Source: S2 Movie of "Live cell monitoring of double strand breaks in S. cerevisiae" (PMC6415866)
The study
The authors use fluorescently tagged repair and checkpoint proteins to follow DNA double-strand breaks in living budding yeast. The strain background has three cleavage sites for the HO endonuclease, on three different chromosomes; adding galactose switches on HO, which cuts them.

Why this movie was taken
It is one of three movies of strain DW546, which lacks the recombination protein Rad52 (rad52Δ), filmed from about 3 h after HO induction. Green is Ddc2-GFP, a checkpoint protein that gathers at broken DNA, so bright green spots (foci) report sites of damage; the paper also notes that some foci can come from spontaneous damage. Single panel, spinning disk confocal, z-slices 0.5 µm apart. The printed clock runs from 00:00 to 09:30 (read as min:s, since the paper describes ten-minute observations), with 20 frames, so about 30 s apart. Scale bar 5 µm. The caption does not say whether the GFP is the standard or monomeric version.

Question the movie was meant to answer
Without Rad52, how do the number, position and brightness of the Ddc2-GFP foci behave over about ten minutes?

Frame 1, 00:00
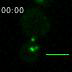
Inside this budding yeast, Ddc2 has gathered at broken DNA in what is probably a single nucleus. From other work, once HO cuts a chromosome, nucleases chew back the 5′ strands, RPA coats the exposed single strands, and Ddc2 (yeast ATRIP) binds RPA and brings in the kinase Mec1 (ATR). Mec1 signals through Rad9 and Rad53 to hold the cell before anaphase. Normally Rad52 helps Rad51 replace RPA so the ends can search for a homologous template. Without Rad52 that route is blocked, so resected ends should stay RPA-coated and keep holding Ddc2. The movie asks whether such foci stay separate, merge, or change in brightness over ten minutes.

About 3 h after induction, the checkpoint protein is already concentrated in three resolvable foci: a bright, elongated one, a dimmer neighbour about 1 µm away, and a separate one about 2 µm off. A weak haze around them is probably unbound nuclear Ddc2. Three foci fit three HO cuts, but one focus may hold several ends, and spontaneous damage may contribute. The brightest may carry more single-stranded DNA or two unresolved breaks. Diffuse Ddc2 outlines two joined cell bodies, about 6 and 4 µm wide. Two foci lie in the smaller body and the separate one sits at the neck between them, as expected if the nucleus of a large-budded, checkpoint-arrested cell has moved up to the bud neck. No nuclear marker confirms this.

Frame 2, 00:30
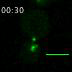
The broken ends keep their Ddc2 and stay apart: the same three foci persist, so none has visibly merged, dissolved or newly formed in 30 s. That fits RPA-coated DNA that cannot pass to Rad52-dependent repair, though half a minute is too short to test this.

The damaged chromatin is still mobile. The separate focus and the brightest one both shift about 0.3 µm in roughly the same direction while the larger cell body does not move with them, so part of this could be the nucleus shifting inside the cell. The dim focus moves differently, closing on the separate focus from about 1.9 to 1.5 µm and on the brightest from about 1 to 0.8 µm, so some motion is probably the chromatin's own, although movement in depth is hidden here. The brightest focus turns from a slanted bar into a bright head with a dimmer tail. This modestly favours two unresolved breaks or separated ends shifting within it, but a flexing single-stranded tract or noise could look similar.

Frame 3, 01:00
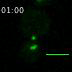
Two of the damage sites have now come into contact, or at least overlap along the line of sight. The dim Ddc2 focus is no longer resolved from the brightest one, and together they form a slanted bar about 1.5 µm long. The bar is much longer than the compact separate focus, so it probably still holds two or more sites touching end to end rather than one fused focus. If the contact is real, resected ends can meet without Rad52, perhaps through random chromatin motion, with Ddc2's GFP or checkpoint protein contacts possibly prolonging it. Overlap at different depths, or a reshaping of the brightest focus, could look the same. Later separation would point to a brief encounter or overlap.

The separate focus remains distinct, having moved about 0.3 µm and staying roughly 2 µm from the bar's centre. Both structures still hold strong Ddc2 signal, so the drop in count need not mean repair.

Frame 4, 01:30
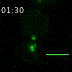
The contact between damage sites was brief or only apparent: the bar has come apart within 30 s. A dim Ddc2 focus is resolved again, about 0.8 µm from the brightest structure and close to where the bar's end lay, so the earlier overlap had not become a stable merger. Without Rad52, these sites seem able to come close without staying together, although separation in depth would look similar.

The brightest structure has swung to a new orientation and now shows two peaks about 0.6 µm apart, which strengthens the idea that it holds two Ddc2-bound sites. These could be two breaks, the separated ends of one break, or cut sister chromatids, so four peaks need not mean four breaks. Because the separate focus moved less than about 0.1 µm, the rearrangement is probably local chromatin motion rather than whole-nucleus drift. Ddc2 persists at all the sites, giving no sign of repair; the separate focus looks slightly dimmer, but that could be flicker or focus.

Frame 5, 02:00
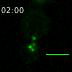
The brightest damage site is opening into two Ddc2 foci, which supports the earlier reading that it held more than one Ddc2-bound site. Its two peaks have moved from about 0.6 to 0.9 µm apart, with only a faint link between them. Nearly all of that comes from one peak moving about 0.3 µm, while its partner and the separate focus each shift less than 0.1 µm. The damaged chromatin is therefore probably moving locally, on its own tether, rather than being carried by the nucleus.

Four foci are now resolved, but this need not mean a new break. The pair could be two HO cuts, cut sister chromatids, or the two ends of one break drifting apart; in other work, MRX and Rad52 both help hold ends together, so loss of Rad52 might favour the last. The dim focus stays distinct, about 1 µm from the moving peak. Ddc2 remains at every site, with no sign of stable clustering or repair.

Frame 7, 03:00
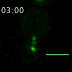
The two Ddc2-bound sites that had begun to separate have closed up again, so the earlier opening was a reversible excursion rather than a steady drifting apart. Their spacing falls from about 0.9 to 0.5 µm within 30 s and stays near that for the next 30 s, although the pair changes orientation and its centre moves about 0.4 µm. Repeated return favours partners that are linked, such as sister chromatids held by cohesin or the two ends of one break, but two breaks confined in a small volume could do the same. They still form an elongated, two-part body, so this is not clear fusion.

The dim focus moves away from the pair and toward the separate focus, narrowing that gap from about 1.3 to 1 µm. It nearly fades midway, then recovers, which is more likely movement in depth than Ddc2 release. The separate focus barely moves, perhaps because its chromatin is more tightly tethered. All the sites still hold Ddc2, with no sign of repair.

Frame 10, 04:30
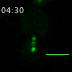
The closely spaced pair of damage sites makes a second excursion and then closes more tightly than before. Its Ddc2 peaks move from about 0.45 to 0.7 and then 0.9 µm apart over a minute, mainly because the dimmer partner moves outward, then collapse within 30 s into one short focus. This focus lies between the two previous positions, nearer the brighter one, so the sites may have met or overlapped. Its signal, however, is a quarter to a third below the pair's sum just before. Two sites fused in the same plane should add up, so overlap at different depths, or a partner partly out of focus, explains this at least as well as true contact; Ddc2 loss is also possible.

Opening to nearly the same limit twice and returning strengthens the idea of a physical link or shared confinement. Coming this close evidently does not require Rad52, but whether the sites touch or stay together is untested. The dim and separate foci remain resolved about 1 µm apart throughout, so proximity alone has not merged them. Three foci are now countable, with no evidence of repair.

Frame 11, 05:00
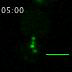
The tight focus has reopened into two Ddc2-bound sites within 30 s, so the contact at 04:30 was an encounter or overlap, not a lasting fusion. If the brighter site is the same one as before, which the overlap leaves uncertain, it has moved about 0.7 µm toward the dim focus, while its fainter partner lies about 0.5 µm the other way, leaving them about 1.15 µm apart. That exceeds the earlier openings of about 0.9 µm, so any link between them must be loose. The partner has regained much of its signal, so return from another depth could contribute.

The brighter site now lies about 0.8 µm from the dim focus, with weak Ddc2 signal between them that may be only blur. The dim and separate foci each shift about 0.1 µm or less and stay about 0.9 µm apart, so local chromatin motion is more likely than nuclear drift. Four foci are again countable: without Rad52, sites come together, but this meeting did not hold, and the changing count gives no evidence of repair or new breaks.

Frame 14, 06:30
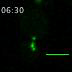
Three damage sites have drawn together into one compact chain, and part of this contact is outlasting the earlier encounters. The faint partner swings back toward the brighter site, narrowing their gap from about 1.15 to 0.6 µm within 30 s, then relaxes to about 0.75 µm. It is no longer faint: its Ddc2 signal rises by almost half between 05:00 and 06:00 while the separate focus stays steady, probably because it moves back into focus, although more Ddc2 binding cannot be excluded. The dim focus behaves differently: it becomes continuous with the brighter site, with no gap in signal between them, and by 06:30 survives only as an extension of it. This association has lasted about a minute, unlike the brief contact at 01:00, so a small Ddc2 cluster may be forming without Rad52, possibly held by checkpoint proteins or GFP self-association. Overlap in depth or confined chromatin could still explain it.

The separate focus barely moves, so the nucleus is not simply drifting. Three peaks are resolved, but the elongated central body probably still holds two sites. Strong Ddc2 signal remains throughout the chain, so the fall in count looks like gathering rather than repair.

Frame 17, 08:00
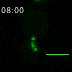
The damaged sites remain gathered in a chain, but contacts within it keep making and breaking, so this is a loose association rather than a fused repair-centre-like focus. The brighter site and its partner draw together from about 0.75 µm and nearly overlap by 07:30, then spring apart to about 0.9 µm within 30 s. As at 04:30, their combined signal drops rather than adds while they overlap, which again suits sites crossing at different depths. Their closeness and return are still consistent with tethered or confined chromatin.

The dim focus stays unresolved from the brighter site until 07:00, about a minute and a half in all, then begins to separate. At 08:00 it is about 0.6 µm away, with Ddc2 signal still bridging them, so the cluster suggested at 06:30 has loosened into neighbours that remain close.

The separate focus shifts only about 0.2 µm and stays about 1 µm from the dim one. Four sites are countable again, so the earlier drop was not repair. The brighter site loses about a third of its signal between 07:30 and 08:00 and is now no brighter than the others. That is too fast and too local for bleaching, so movement in depth or separation of overlapping sites is more likely, though Ddc2 loss cannot be excluded; after the overlap, it may not be the same site.

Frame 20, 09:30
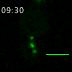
The dim and brighter damage sites come together again into one Ddc2 focus, their second lasting association after the one around 06:00. The 0.6 µm gap at 08:00 is gone by 08:30, and the joint focus becomes the brightest at 09:00, as expected if two sites add their signal. By 09:30 it is about a third dimmer and stretched to roughly 0.85 µm, longer than the 0.6–0.65 µm of a single focus, as if two sites lay about 0.5 µm apart inside it. So they are still together but probably not fused, and overlap in depth remains possible.

Meanwhile the brighter site's former partner moves away, from about 0.9 to 1.3 µm, the widest gap yet. If sites have kept their identities through the overlaps, the broken ends change neighbours, which weakens the idea of one tightly linked pair. The separate focus shifts about 0.3 µm between 08:30 and 09:00 and now lies about 1.6 µm from the joint focus.

Over the movie, the count alternates between three and four as sites meet and part. Without Rad52, they can associate for a minute or more, perhaps aided by GFP, but do not gather into one lasting centre. The separate focus dims at 09:00 and the former partner only at 09:30; the diffuse cell signal hardly changes then, so movement in depth is likelier than bleaching. Ddc2 persists at every site, giving no sign of repair.

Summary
After HO cuts a chromosome, nucleases expose single-stranded DNA. From other work, RPA coats this DNA and Ddc2 binds it with Mec1, arresting the cell. Without Rad52, Rad51 cannot be loaded normally, so the ends should keep Ddc2.

In this single large-budded cell, probably in one nucleus at the bud neck, Ddc2 stays at the damage sites for 9.5 min. Three foci at 00:00 become four by 01:30–02:00, when the brightest resolves into two sites. This pair closes by 03:00, reopens, overlaps at 04:30 and lies about 1.15 µm apart at 05:00. From 05:30 to 07:00 the brighter site is joined to the dim focus. They are resolved again at 08:00, then rejoin by 08:30 and stay together to the end, while the former partner moves about 1.3 µm away.

The sites therefore move locally, meet, part and seem to change neighbours, probably through confined chromatin motion. The changing count reflects contact and overlap, with no evidence of repair or new breaks.

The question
The movie answers this partly. Resolvable Ddc2-GFP foci alternate between three and four (00:00, 02:00, 04:30, 08:00, 09:30). Some contacts end within 30 s (01:00–01:30, 04:30–05:00); two last longer, from 05:30 to 07:00 and from 08:30 until filming ends at 09:30. Without Rad52, sites can come together, but no single lasting centre forms. A later paper likewise cites breaks that coalesce and dissociate independently of Rad52 (PMC7924958).

Individual foci flicker, but their combined signal stays within about 15% of its mean, even as diffuse Ddc2 signal in the larger cell body falls by about a third, mostly in the first three minutes and probably by bleaching. Overlaps at 04:30 and 07:30 lose signal, which suits sites at different depths; only the joint focus at 09:00 brightens. One cell, hidden depth, sites followed through overlaps and unknown GFP type limit the reading. Two sister movies of VE290, a strain not labelled rad52Δ, show one focus for 5 min and two foci held about 1.1 µm apart for 6 min. That is steadier than here, but strains and frame intervals differ, so Rad52's role in clustering cannot be settled.

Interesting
1. The foci lie across a span that stretches and shortens between about 2 and 2.9 µm, longest at 04:00 and 09:30. A yeast nucleus is often described as a sphere about 2 µm wide and elongates in G2 or M near the bud constriction (PMC5201014). The separate focus sits at the neck, so the nucleus may be stretched toward it. Confidence is moderate for the neck position, low for the shape. Nup49-mCherry and Spc42 markers, with and without nocodazole, would test this.

2. The separate focus stays almost still from 01:30 to 06:30 while the others rearrange, then shifts about 0.5 µm by 09:30, mostly after 08:30. Its break may be tethered, near a centromere or at the nuclear envelope, or confined by the neck. The low mobility is fairly clear, but its cause is a guess. Tagging each cut locus and the envelope, then removing Mps3 anchoring, would test this.

3. Four sites can exceed three cuts because sister chromatids or the two ends of one break separate; Rad52 is known to help keep ends tethered (PMC4287487). Another rad52Δ sister movie also shows four foci. Confidence is low, since spontaneous damage is possible. Differently coloured arrays flanking one HO site, in a one-cut strain filmed in G1 and G2, would distinguish these.

